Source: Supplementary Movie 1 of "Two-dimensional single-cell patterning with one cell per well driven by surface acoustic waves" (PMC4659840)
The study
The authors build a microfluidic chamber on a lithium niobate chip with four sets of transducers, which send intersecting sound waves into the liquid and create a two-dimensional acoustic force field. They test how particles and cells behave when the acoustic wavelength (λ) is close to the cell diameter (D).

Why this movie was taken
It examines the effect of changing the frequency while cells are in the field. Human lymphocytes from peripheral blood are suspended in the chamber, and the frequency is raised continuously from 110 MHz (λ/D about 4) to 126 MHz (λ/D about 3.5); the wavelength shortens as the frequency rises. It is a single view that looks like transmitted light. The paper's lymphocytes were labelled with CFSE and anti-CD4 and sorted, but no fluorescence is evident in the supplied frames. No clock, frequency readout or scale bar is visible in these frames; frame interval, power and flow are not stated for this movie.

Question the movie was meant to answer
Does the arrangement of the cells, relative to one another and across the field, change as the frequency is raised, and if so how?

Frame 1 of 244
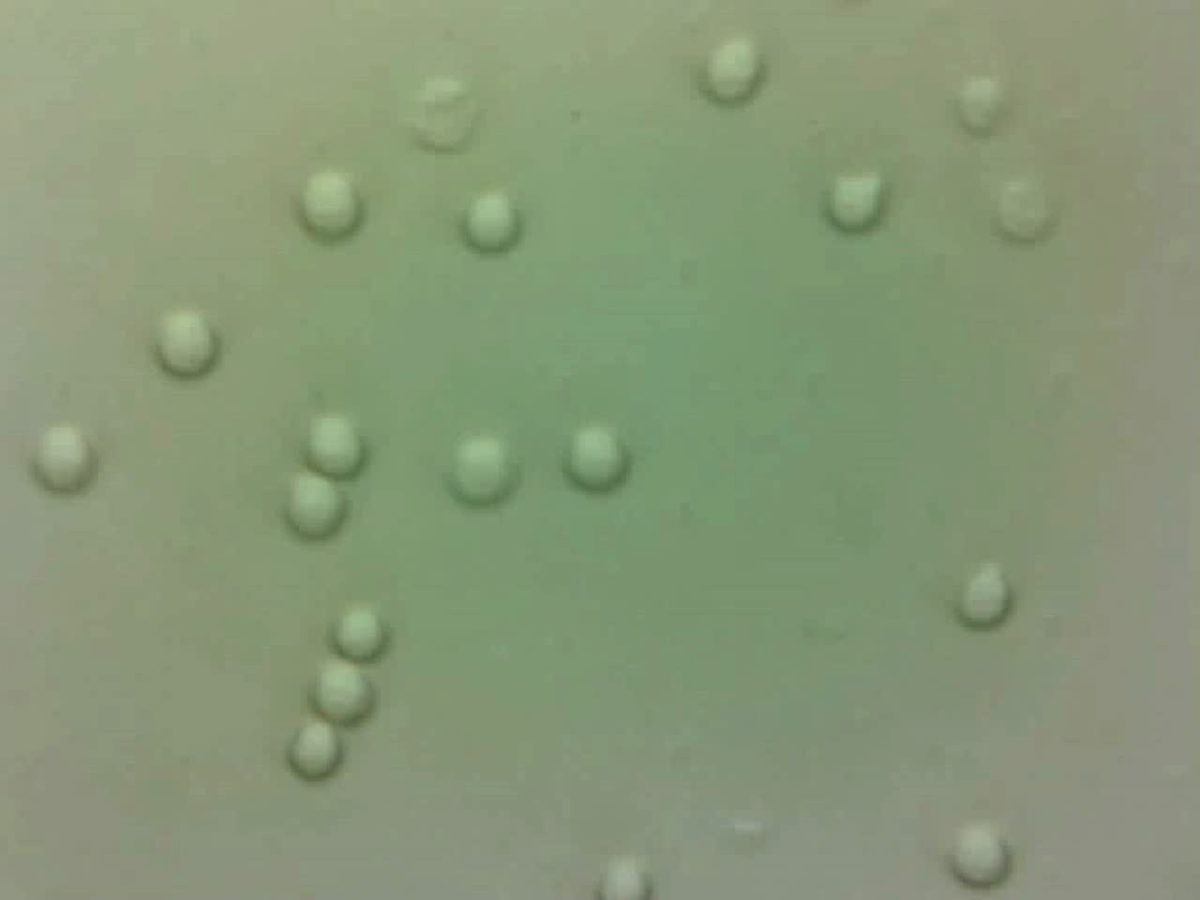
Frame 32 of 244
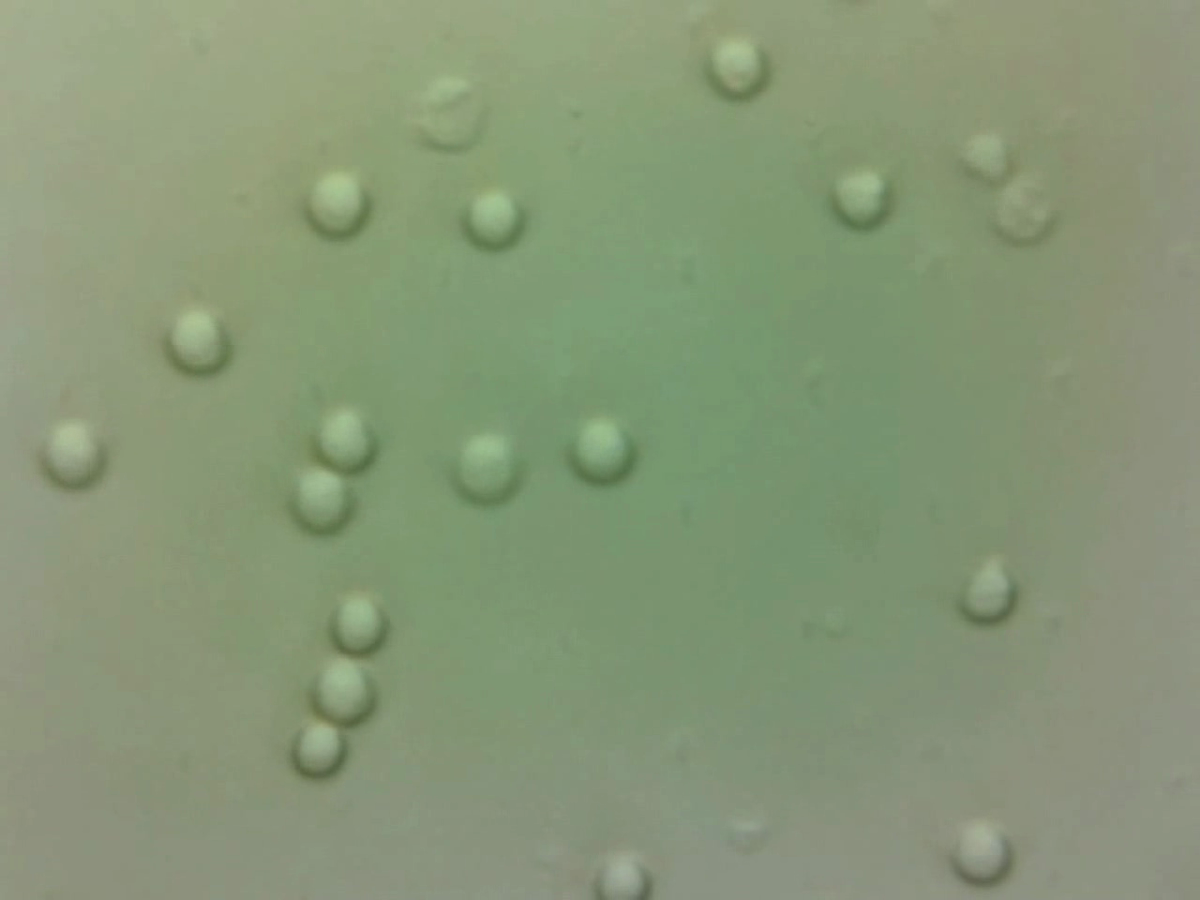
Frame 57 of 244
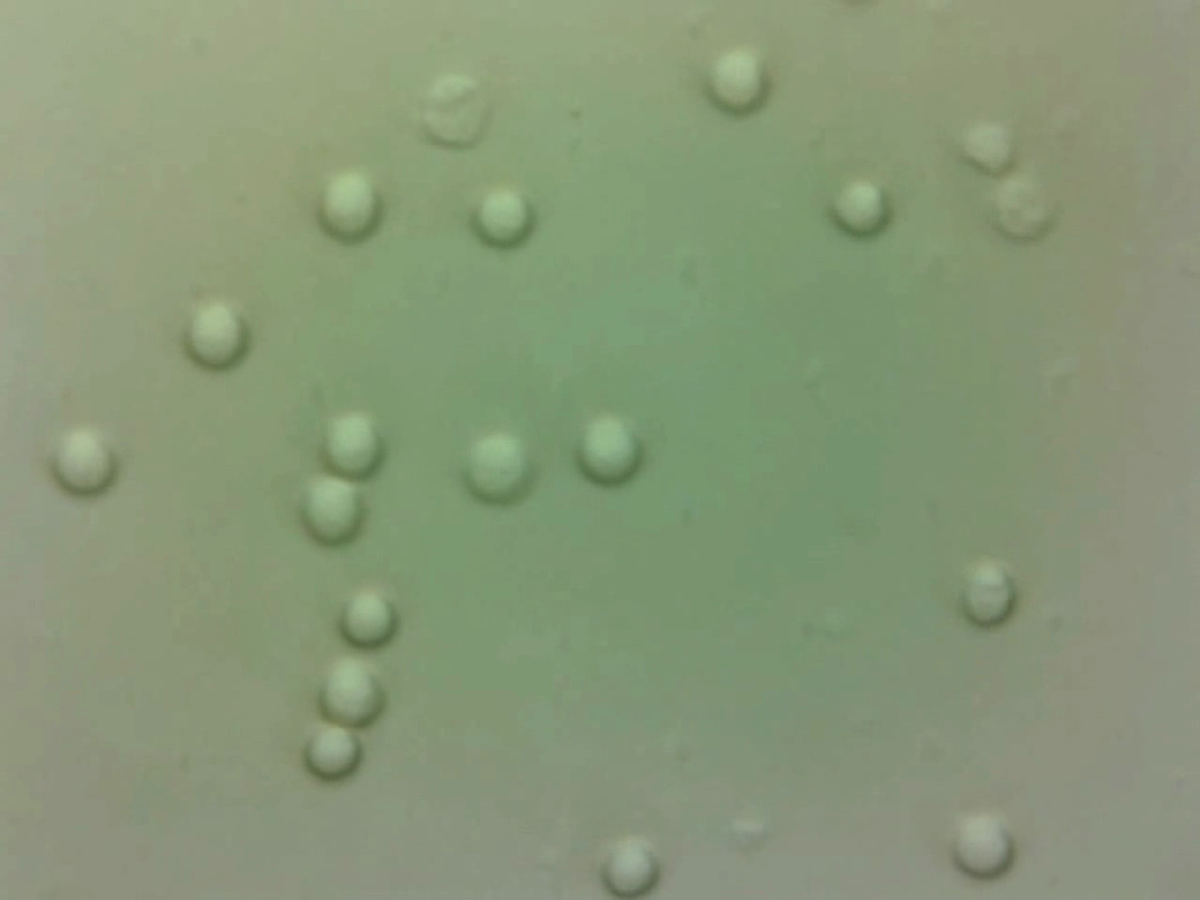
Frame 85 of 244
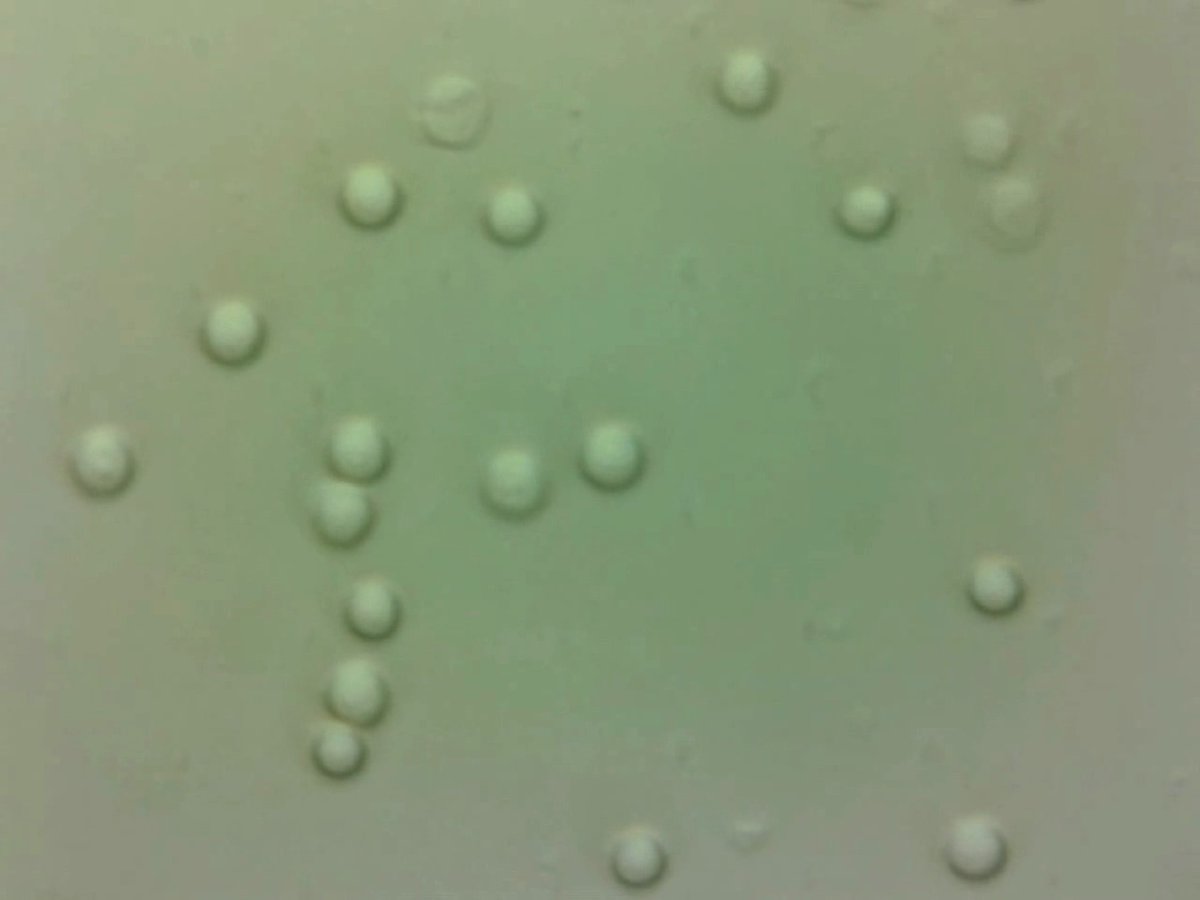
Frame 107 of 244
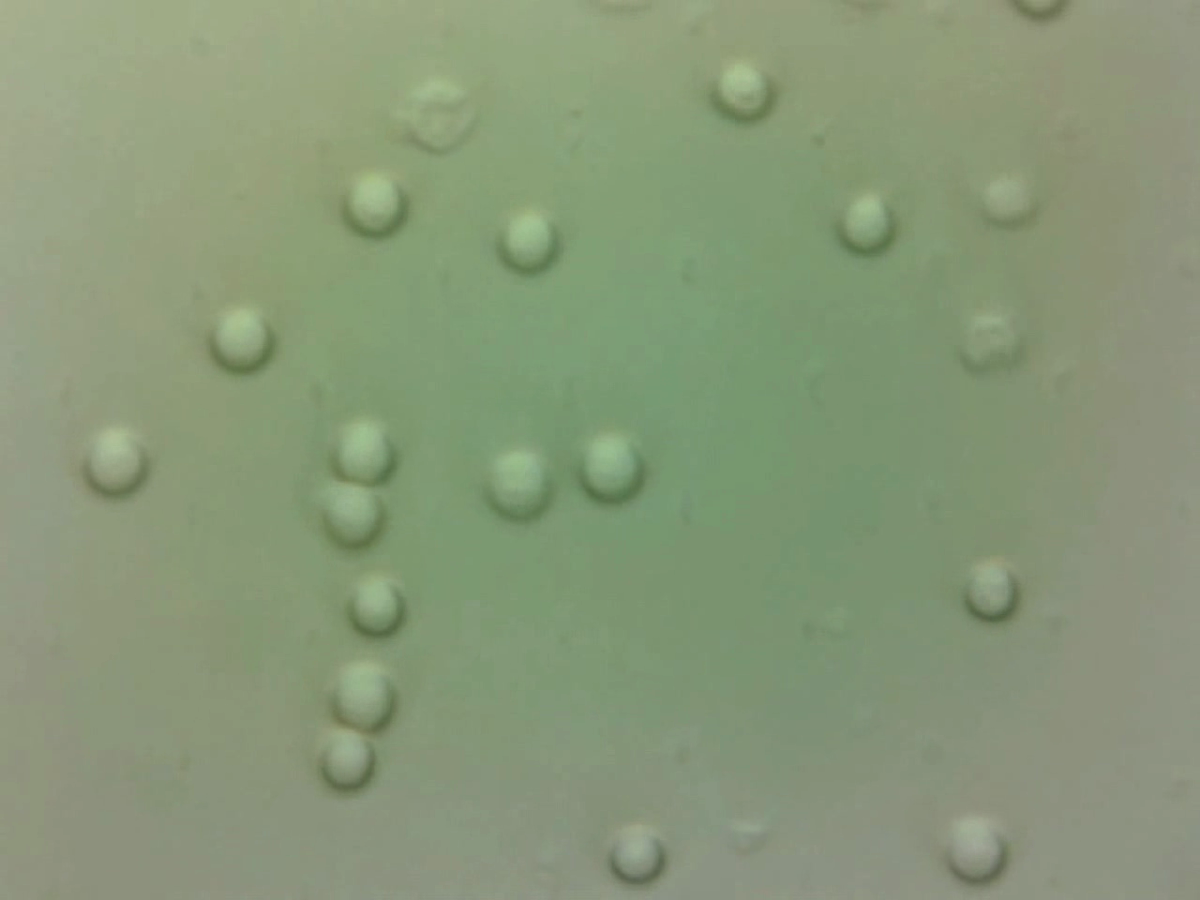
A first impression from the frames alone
Contacts and most hops before the final splits lie along one axis, then the final splits go along the other. Seen: the pair, the trio, the four-cell chain and the small-plus-grainy couple are all stacked roughly along columns. The closest row neighbours approach but never touch. The early approach of the small cell, the grainy cell's hop (frames 104-107), the pair member's hop (by frame 120) and the grainy cell's later slip all run mainly along columns. Only the cell entering at the top moves diagonally. The final expulsions then run along rows. Inference: the two standing waves may be unequal, leaving weaker confinement along columns. Known acoustics also predicts attraction between particles lying side by side along a nodal line. A change in this balance near frame 144 could switch the escape axis. The background does not mention anisotropy.

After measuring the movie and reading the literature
Trapped cells lean along alternating checkerboard diagonals
Early in the frequency sweep, lone and touching lymphocytes move or lean along opposite diagonals on alternate squares of the trap grid, and the touching cells then turn gradually before parting, so the reported sudden switch from columns to rows is not what the film shows.

The first reader saw cells touch and hop along columns, then split along rows, and proposed unequal waves whose balance switches near frame 144.

First, what limits the answer. One movie contains the sweep, with four groups of touching cells and twelve trackable single cells, only three on even sites. No field map exists. My key test did not reach significance in Movie 2 (20 cells, p=0.08), and single cells do not show the reversal that late doublets suggested.

The outline of the observation holds: 3 of 3 early groups lie nearer the column, hops are mainly downwards, and 2 of 2 final splits end along rows. But the stacks lean 17-36 degrees, in opposite directions on odd and even sites. They turn gradually: the pair crosses the column by frame 119, the lower doublet goes from -22 to +42 degrees, and the upper one from +7 through -32 to a true row contact in frame 145. So there is no abrupt switch, and row neighbours do touch once.

Single cells show why. If traps were simply weaker along columns, jitter would be larger in y with no diagonal preference. Instead, in frames 1-60 and again in 61-110, horizontal and vertical jitter are negatively correlated in 9 of 9 odd-site cells and positively in 3 of 3 even-site cells, a complete separation with chance 1/220 per window. The diagonals match the leaning groups. The y excess is only about 10%. The two sublattices are also offset, by (29.5, 19.8) pixels at first and (12.4, -4.0) at frame 143, while pitch stays equal on both axes. Camera shake or image shear cannot know parity.

I infer that the crossed waves interfere and give neighbouring wells soft axes on opposite diagonals, and that this weakens with frequency. Whether relative phase is responsible is untested; late turning could also come from crowding in the four-cell chain, which probably sets the sideways exit because the column is full and the left sites are empty. A modest column weakness may add to it: 26 of 29 close pairs in Movie 2 lie near the column, though they are not independent and there is flow.

The paper reports segregation on ramping and suggests locally unequal fields for red-cell contacts. None of its ten figures or its supplement text shows tilt, diagonal jitter or sublattice offset. Unequal-field anisotropy is thus partly in print; the parity pattern is a small new case of known wave interference. The decisive test is to shift one transducer pair's phase at fixed frequency and see whether lone-cell jitter changes diagonal.

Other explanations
(1) Unequal x and y strength, weaker along columns. For: column bias in Movies 1 and 2; y jitter slightly larger in 10/12 cells in f1-110; paper invokes a locally stronger field. Against: y/x only about 1.1, equal late, and it predicts neither opposite diagonal jitter nor opposite tilts. Contributor about 0.4; sole cause with a switch at f144 about 0.05.
(2) Crowding. For: the four-cell chain fills two sites below another cell, so the upper doublet can exit only sideways; both exits go left into empty sites. Against: the lower doublet appeared to have an empty site below; rotation began before the chain. Could also turn late doublets without any trap reversal. Sets exit direction: about 0.6.
(3) Bjerknes attraction: explains persistence of contacts; not measured; compatible with all.
(4) Flow or lattice drift along y: the decaying offset would give positive x-y correlation on both sublattices, not the negative sign of 9/9 odd cells. Main cause about 0.05; it matters in Movie 2.
(5) Image shear, tearing, codec: would give one sign to all cells; cannot know parity. Under 0.03.

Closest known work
Nearest, opened: PMC4659840 (source). Same: de-clustering on a frequency ramp, axis-dependent contacts blamed on a locally stronger field, checkerboard antinode map. Left as new: parity-dependent tilt and jitter, gradual turning, decaying sublattice offset, in one movie. PMC7074662 (passages opened): secondary force perpendicular to propagation in a 1D half-wave channel at 2 MHz; no 2D lattice or sweep. PMC6680761 (abstract only): numerical pair force in a standing wave. PMC5059748 (abstract only): one droplet per node arrays. Six searches found no parity-dependent trap orientation; the search covers titles and abstracts only. Phase-dependent node shape in coherent crossed waves is remembered as known physics, not traced here.

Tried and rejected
Sudden switch at f144: rejected, turning starts well before. Common field jump at the split: none large. Different pitch on the axes: rejected. Strongly softer columns: the LoG tracker gave y/x 1.40 and 1.65, but templates give 1.0-1.2. Trap-axis reversal in lone cells: tested, not seen. Sign test in Movie 2: not significant. LoG tracking repeats the sign in Movie 1 less cleanly: 9/9 odd negative and 2/3 even positive in f1-60, 9/9 and 3/3 in f61-110, 7/9 odd negative at f111-137, and late odd mean near zero. Early nearest-peak tracks of touching cells merged, so contact angles came from per-frame detection. One census gave no output; the next was swamped by side borders, redone.

